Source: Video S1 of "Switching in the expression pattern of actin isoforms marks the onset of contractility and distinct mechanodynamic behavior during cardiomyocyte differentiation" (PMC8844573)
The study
The authors differentiate cardiac progenitor cells derived from human pluripotent stem cells into immature cardiomyocytes (iCM) and compare them with more differentiated cardiomyocytes (mCM), looking at movement, cytoskeletal proteins and cell mechanics.

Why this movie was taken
It is part of the description of spontaneous movement in the cultures. It shows live, unlabelled iCM with no drug added, filmed at 37°C and 5% CO2; iCM were followed over 7 days of culture, and the day of this movie is not stated. Left: phase contrast. Right: what appears to be the motion signal for the same field, in false colour, computed as the absolute grey-level difference between each frame and the one before; it is not a fluorescent marker. Without movement, this signal stays at noise level. Recordings were made at 25 frames per second; the printed clock runs from 00:00 to 00:10, which fits about 10 s of real time. Scale bar 100 µm.

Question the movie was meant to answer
Is there spontaneous movement in the iCM culture, and if so, where in the field and with what timing?

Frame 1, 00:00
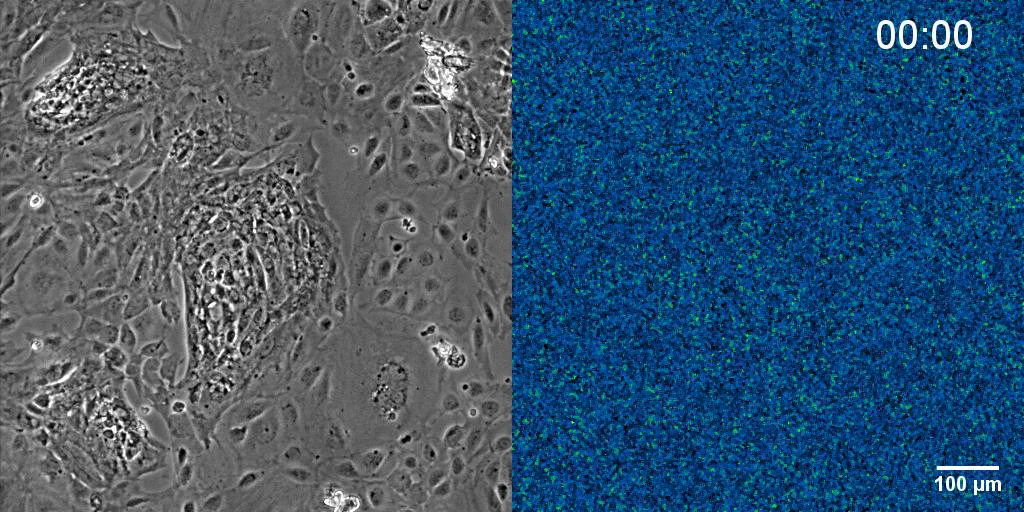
This culture is a mixed sheet of human cells leaving the progenitor state for the cardiac one. Several compact, multilayered clusters, the largest roughly 250 by 350 µm, sit among thinly spread, flat cells with visible nuclei, and a few bright, rounded clumps are probably dying or loosely attached cells. Without markers, phase contrast cannot say which cells are cardiomyocytes; the dense clusters are my guess, because crowded cells are more likely to be electrically and mechanically coupled.

In cardiomyocytes generally, spontaneous depolarisation and calcium release from internal stores raise cytosolic calcium, which lets myosin pull on actin until calcium is pumped away and the cell relaxes. Gap junctions spread excitation, so coupled cells shorten together. In immature cells, sparse, poorly aligned myofibrils make this weak, local or irregular. The movie asks whether such movement arises here without a drug, and whether it is rhythmic and shared.

At this instant the cells are mechanically still: the motion signal is uniform noise, with no outline of the large cluster or its neighbours. One frame-to-frame comparison spans only about 40 ms, so this could be the rest between beats or a culture that does not contract at all. Slow crawling would also escape it.

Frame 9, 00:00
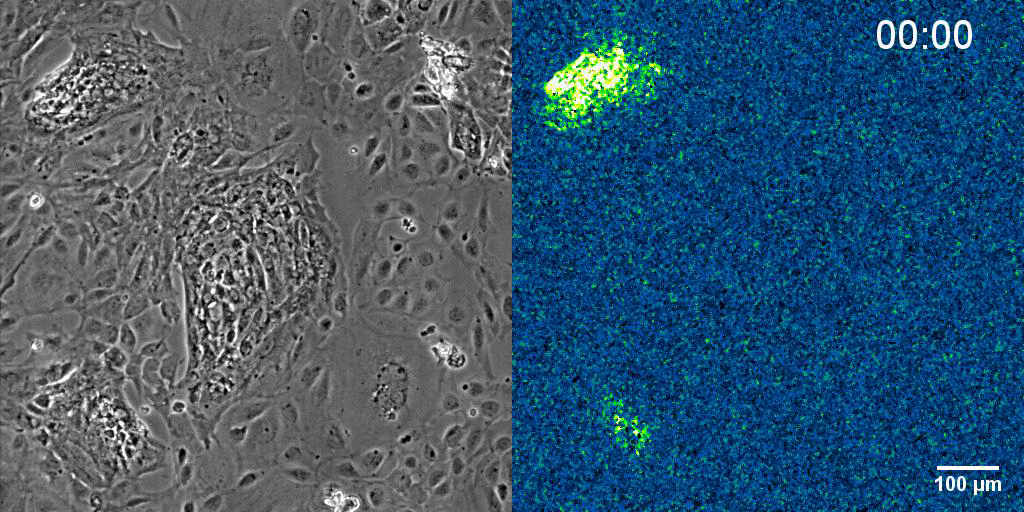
Two separate cell clusters twitch one after the other without any drug, so the stillness at the start was a rest between movements. The lower cluster moves first, in a burst that peaks within about 40 ms and sinks to a weak residue by about 200 ms. Phase contrast shows its cells drawn together by up to about 2 µm, so this is shortening. Such abrupt movement fits calcium-triggered actomyosin contraction far better than crawling. The upper cluster then starts faintly and moves strongly across almost its whole extent one frame later, which suggests its cells are coupled and shorten together. In the last frame the lower cluster's residue rises again, about 240 ms after its start, which is probably the beginning of relaxation.

The clusters lie nearly 600 µm apart, centre to centre, and start about 200 ms apart. They may have independent pacemakers, or excitation may pass slowly through poorly coupled cells between them; one pair of twitches cannot decide.

The largest cluster stays still, so density alone does not identify contractile cells, as I had guessed.

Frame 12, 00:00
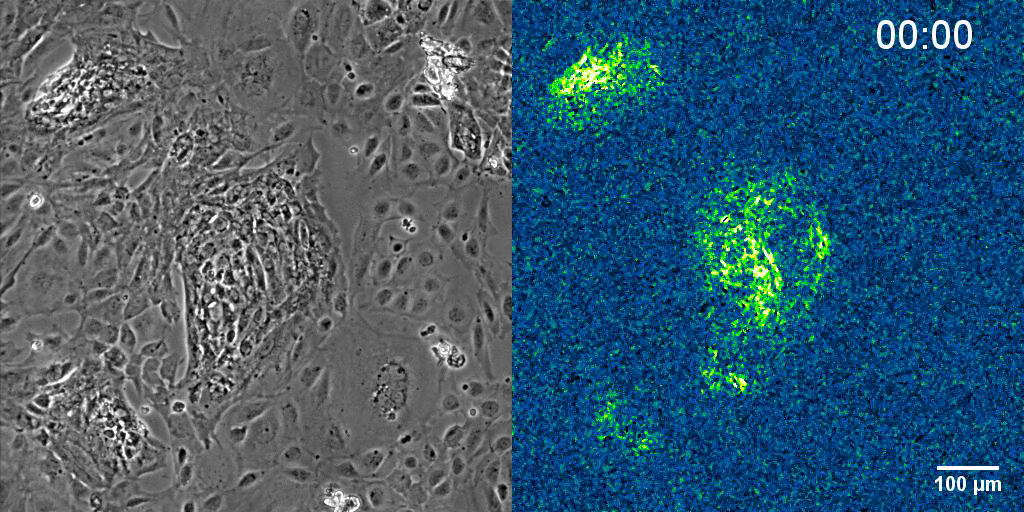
The largest cluster now contracts as well, a third clump joining after the lower and upper ones, so my note that it stays still described only a delay. Its cells begin moving in a small patch near its upper inner side, about 80 ms after the upper cluster started. One frame later, about 40 ms, motion covers most of the cluster and its lower tip, almost 300 µm away, with the far rim strengthening last. Calcium diffusing from cell to cell would be far too slow (4-9 µm per second in rat heart-cell cultures, PMC7771078), so excitation probably spreads through gap junctions, though shortening cells also drag passive neighbours.

The upper cluster's motion peaks and weakens, as expected when shortening slows near its limit. The lower cluster makes a second, weaker movement that peaks early in this interval, and phase contrast shows its cells easing back toward their resting positions, so this is relaxation.

The largest cluster lies nearer the lower cluster than the upper one does, yet moves last. That argues against a simple distance-ordered wave; separate pacemakers or uneven coupling remain possible. The thin cells between clusters show no clear motion.

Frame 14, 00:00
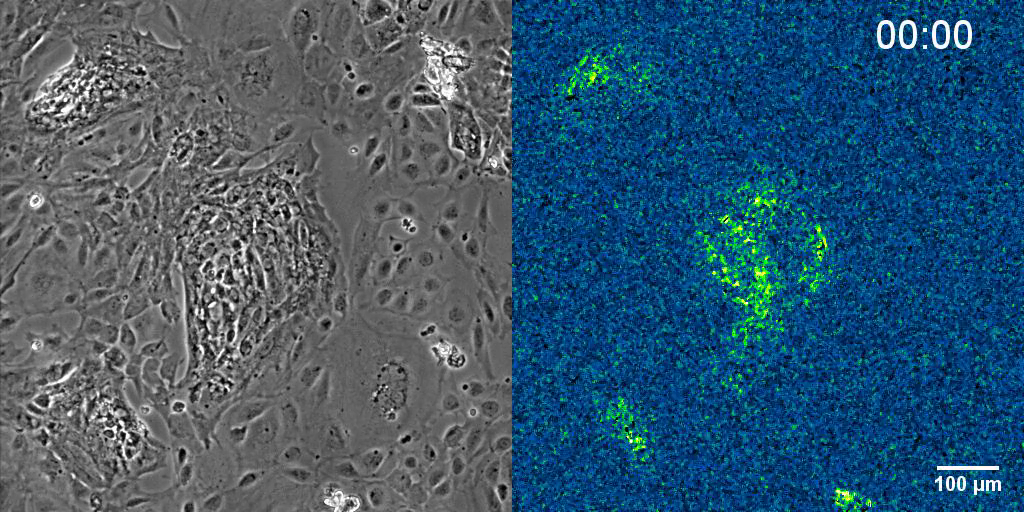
A fourth site now contracts: the bright, rounded clump at the bottom edge goes from no signal to strong motion within about 40 ms. I had guessed such clumps were dying or loosely attached. This one is either contractile itself, its cells rounded up and tightly packed, or is tugged by contracting cells just outside the field. It lies more than 200 µm from the largest cluster, across thin cells that show no clear motion, which slightly favours its own pacemaker, though silent electrical conduction through those cells is not excluded.

Meanwhile the upper cluster slows sharply over about 80 ms and the largest cluster more gradually, its lower tip quieting before its centre and far rim. Motion falling here means shortening is nearing its peak, not that the cells have relaxed, because phase contrast shows both clusters still drawn together. In the lower cluster, the weak movement slowly declines along one band while the cells continue back toward their resting positions. Its relaxation is therefore slower than its shortening, as expected when calcium removal sets the pace.

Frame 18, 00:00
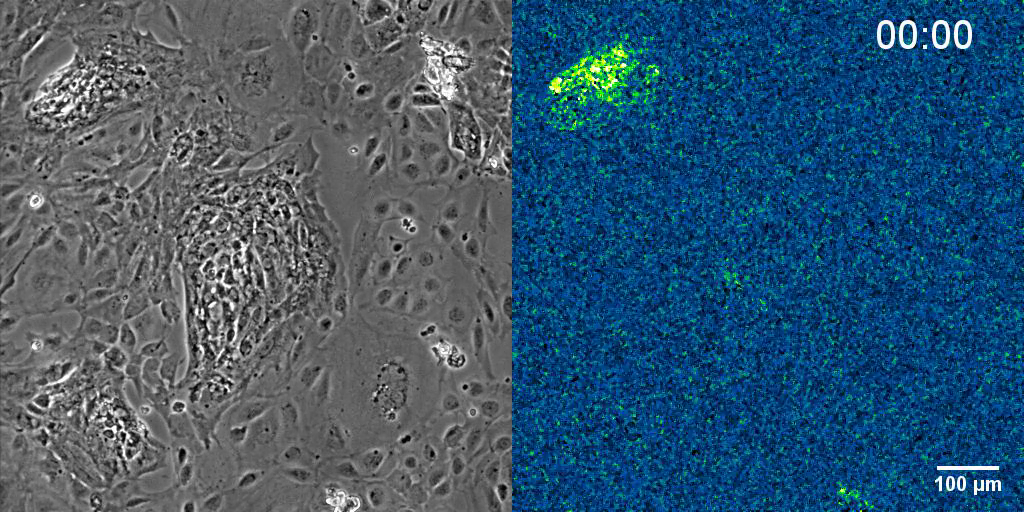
The upper cluster starts a second burst of movement, the relaxation half of its beat: calcium is probably pumped back into stores and out of the cell, cross-bridges let go, and stretched cell contacts and matrix pull the cluster back. Its motion sinks to a weak residue, then within about 80 ms covers nearly the whole cluster, strongest at its outer end. The motion signal has no sign, but phase contrast supplies it: the cells had drawn together by about 5% in area and now begin moving back toward where they rested. A quick second contraction would have carried them further in.

The largest cluster falls almost to noise, leaving a faint central patch. Phase contrast shows it still drawn together, so it is held near peak shortening and not at rest. The bottom clump peaks and fades within about 150 ms, while the lower cluster's residue disappears as its cells come close to their resting positions. The largest cluster and bottom clump should each produce a second burst soon.

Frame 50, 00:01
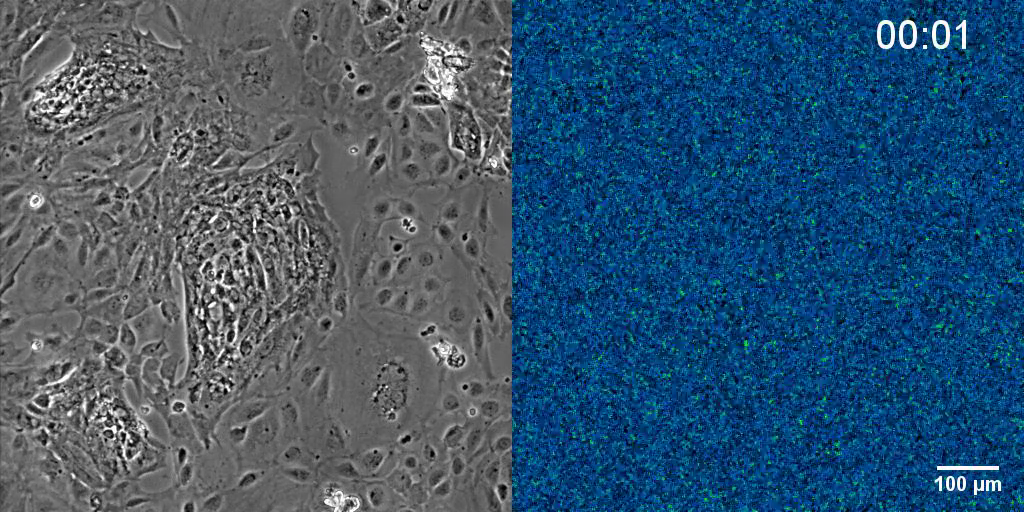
All four contractile sites finish their beat and the sheet returns to rest, with every cluster back near its starting position in phase contrast, as expected if the second bursts are relaxation. The predicted second movement appears in the largest cluster: its centre and lower tip stir together, the upper inner part joins within about 40-80 ms, and the far rim follows weakly at first. The tip quiets while the centre and rim go on moving. This does not repeat the order of shortening, which began in the upper inner patch, so when cells let go is not simply set by when they were activated; local calcium removal or tension from neighbours may matter. The movement is weaker and more drawn out than the first burst, as expected when recoil is paced by calcium removal and cross-bridge detachment. The bottom clump relaxes last, in a second movement about three quarters as strong as its first. The upper cluster's burst fades within about 400 ms.

Every cluster then stays at noise level for about half a second. The cells are probably between beats, with pacemaker cells slowly depolarising, which this signal cannot detect. Whether the clusters share a pacemaker depends on whether the same order and delays return in the next beat.

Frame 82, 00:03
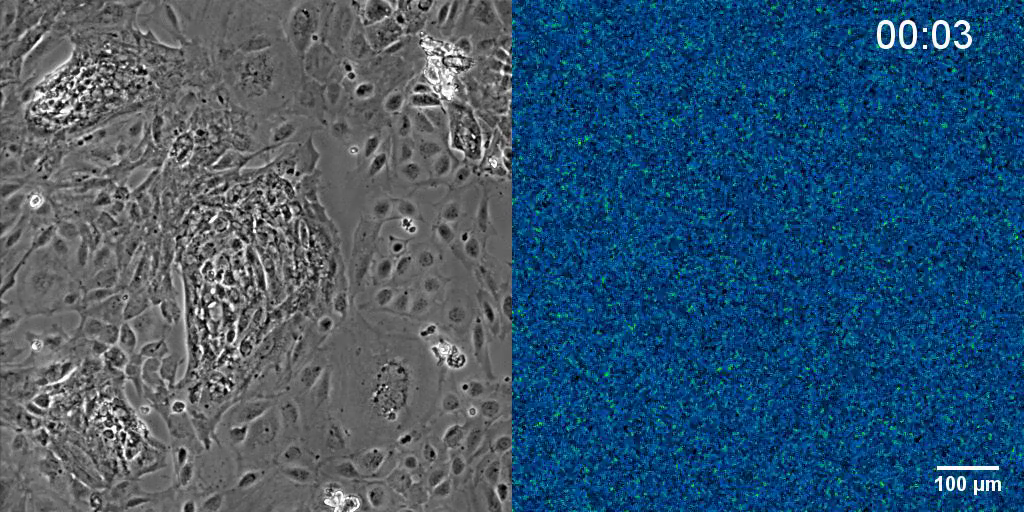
All four contractile sites stay at rest: the motion signal remains noise across every cluster and the thin cells between them for a little over another second, making nearly two seconds of quiet in total. No site has visibly started a second beat about three seconds after the first, so if the movement is rhythmic, its rate is below roughly 20 per minute. That is slow compared with many stem-cell-derived cardiomyocyte cultures, and probably reflects slow pacemaker depolarisation, though calcium and voltage are invisible here.

The silence is itself informative. Four unrelated pacemakers would tend to fire at scattered times, yet these sites all contracted within about half a second and then went quiet together. This shifts my view somewhat toward electrical coupling through the apparently still cells between them, despite the odd firing order. One beat could still be coincidence, and irregular firing cannot be excluded until another comes.

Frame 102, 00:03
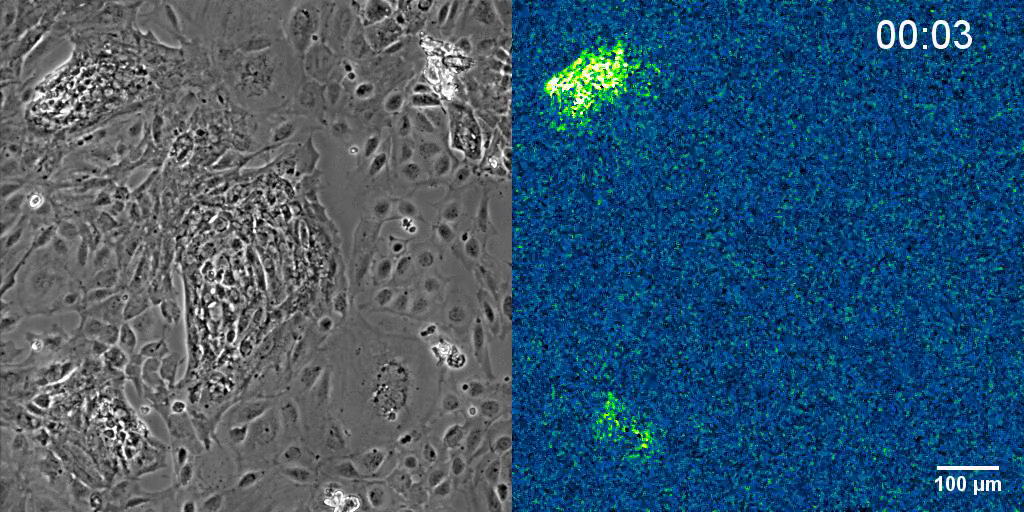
The culture begins a second beat, and the first two sites repeat their order: the lower cluster contracts abruptly after the long rest, then the upper cluster contracts across nearly its whole extent about 320 ms later. That delay is longer than the roughly 200 ms of the first beat. The return of the same order after more than two seconds in which the whole field was still makes coincidence less likely and strengthens the case for coupling or a shared driver, although two pacemakers with similar periods remain possible.

Crossing the 440-570 µm between them in that time would mean under 2 mm per second. That is far slower than the roughly 35 mm per second reported for a young sheet of human stem-cell-derived cardiomyocytes (PMC5339708), but much faster than calcium diffusing from cell to cell. Slow electrical conduction through poorly coupled cells is therefore my best guess, though the intervening cells still show no movement.

The lower cluster's motion falls almost to noise, then weakly revives about 80 ms before the upper one visibly stirs, as its cells turn back toward rest. It begins to relax about 240 ms after it started, as in the first beat. The largest cluster and bottom clump remain still; if they are coupled too, they should follow soon.

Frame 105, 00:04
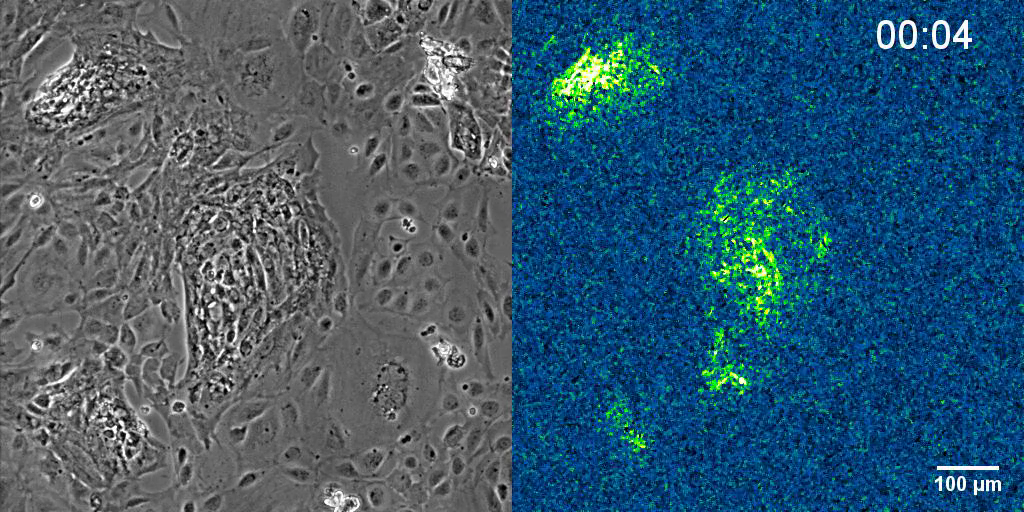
The largest cluster joins the second beat in the same third place, as predicted if the sites are coupled. Its cells again start in a small patch near the upper inner side, and about 40 ms later most of the cluster and its lower tip are moving. A repeated starting point suggests a fixed trigger, either a local pacemaker or the place where excitation enters.

The patch lies on the side facing the upper cluster, so excitation may travel from lower to upper to largest cluster through a few well-coupled cells. That would explain why the largest cluster moves last despite lying nearer the lower one. The connecting cells show no clear motion, so this path is a guess, and a pull from the upper cluster could also be the trigger.

The upper cluster's motion spreads across its inner flank, then starts to weaken, so shortening is probably slowing. The lower cluster keeps its weak residue, consistent with slow relaxation. The bottom clump remains still; its turn is the next test.

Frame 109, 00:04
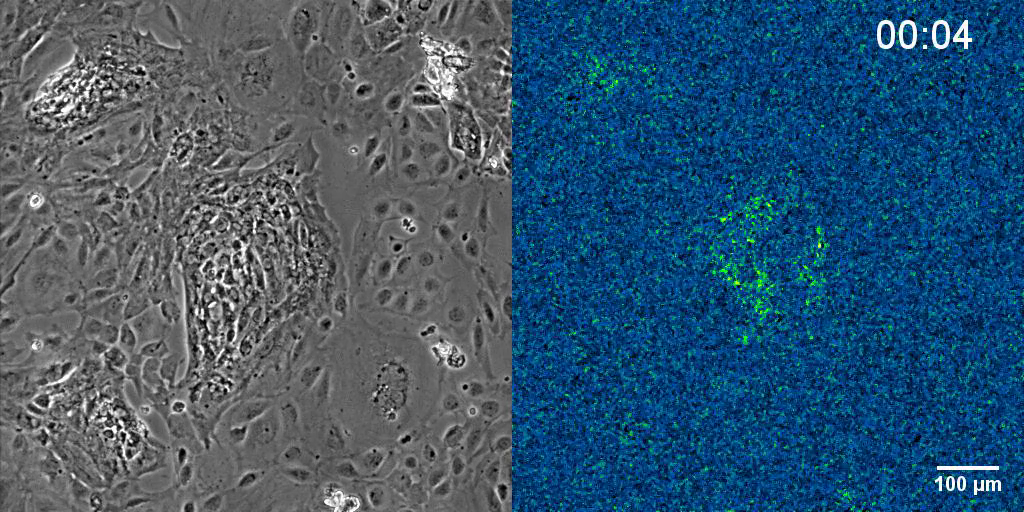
The largest cluster passes its fastest shortening and slows, again from its lower tip inward. Its motion is strongest about 40 ms into this interval, then falls over roughly 120 ms; the tip quiets first, while the central band and far rim keep moving. The rim again strengthens late, so the internal sequence of the first beat recurs, as expected if excitation enters and spreads by a fixed route. Cells between the centre and the rim show little motion, perhaps because they are pulled from both sides with little net displacement.

The upper cluster slows steadily to a faint residue, probably nearing peak shortening with cross-bridges still holding tension. The lower cluster's residue sinks to noise, consistent with relaxation ending.

The bottom clump shows a faint signal only in the latest frame, barely above noise. If it strengthens, all four sites will have kept their order, which would favour a shared drive over independent pacemakers.

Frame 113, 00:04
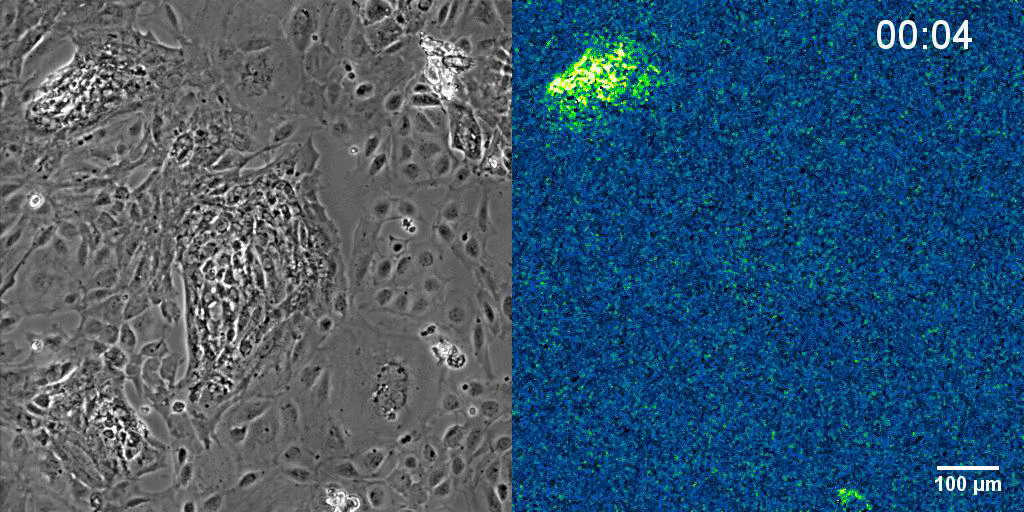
All four contractile sites have now moved in the same order in two successive beats. The bottom clump completes the second sequence: its faint signal becomes strong within about 40 ms, then wanes over the next 80-120 ms. Independent pacemakers would need closely matched periods to keep this order across beats about 3.6 seconds apart, so I now favour a shared drive, probably excitation passing through weakly coupled cells. The route is still unseen, and cells outside the field could be pulling the bottom clump.

The upper cluster again goes from weak residue to a second burst. Motion rises over about 120 ms across nearly the whole cluster, strongest at its outer end, as in the first beat. Phase contrast shows its cells starting back from full shortening toward their resting positions, so this is again relaxation, with cross-bridges probably releasing and elastic recoil stretching the cells back. It comes about 360 ms after the cluster began to contract, the same as in the first beat.

The largest cluster fades to near noise but stays drawn together in phase contrast, so it is held shortened; its own second movement should follow.

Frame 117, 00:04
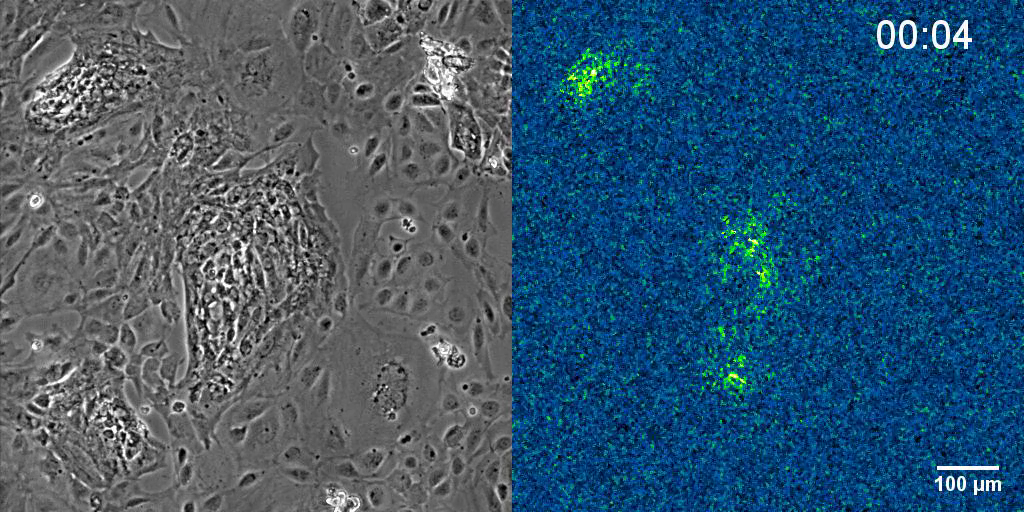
The largest cluster begins the predicted second movement, relaxation as its cells probably pump calcium away and elastic recoil stretches them back. A faint patch near its centre stirs first. Within about 120-160 ms, motion builds through the upper central part and appears separately at the lower tip, while the far rim stays quiet, much as in the first beat. A second excitation should have swept the cluster in about 40 ms, as shortening did; this start is weaker and gradual, and phase contrast shows the tip already moving back toward its resting position.

The upper cluster loses more than half of its shortening over the same period, slowing as it does so. Its inner flank quiets first and its outer end moves longest, so its cells probably let go unevenly, or the outer end has furthest to recoil. The two clusters thus repeat their contraction order in relaxation, as expected if each contraction lasts a roughly set time after its trigger.

The bottom clump falls to noise while still drawn together in phase contrast, so it is held near peak shortening.

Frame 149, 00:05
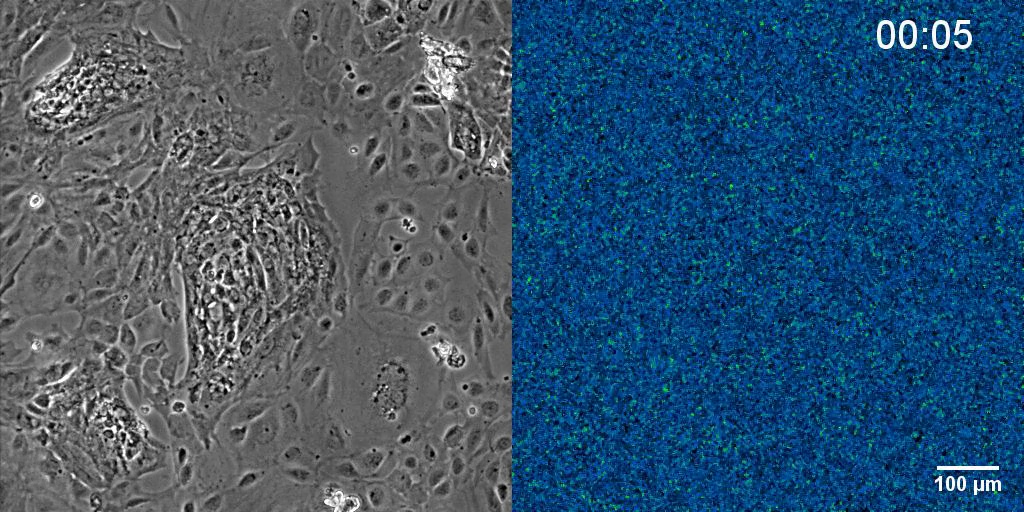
The second beat ends in all four sites, and the culture returns to mechanical rest, with the clusters back near their starting positions. In the largest cluster, the lower tip finishes relaxing first and quiets while the centre keeps yielding; the far rim, still at first, now moves as a separate strip and stops with the centre about 200 ms later. The first beat ended the same way, so the uneven release is a reproducible property of the cluster. It could reflect regional differences in calcium removal or in the load each part recoils against. The bottom clump relaxes last, in a clear second movement about three quarters as strong as its first. It starts roughly 500 ms after the clump contracted, so these cells stay shortened longer than those of the lower cluster (about 240 ms) or the upper one (about 360 ms).

Every site is then at noise level, and none moves again for nearly a second. No early extra beat appears. Calcium stores and ion channels are probably recovering while pacemaker cells drift toward threshold, all invisible here. If the beat is rhythmic, the lower cluster should fire first again near clock 00:07; a very different delay would point to irregular pacemaking.

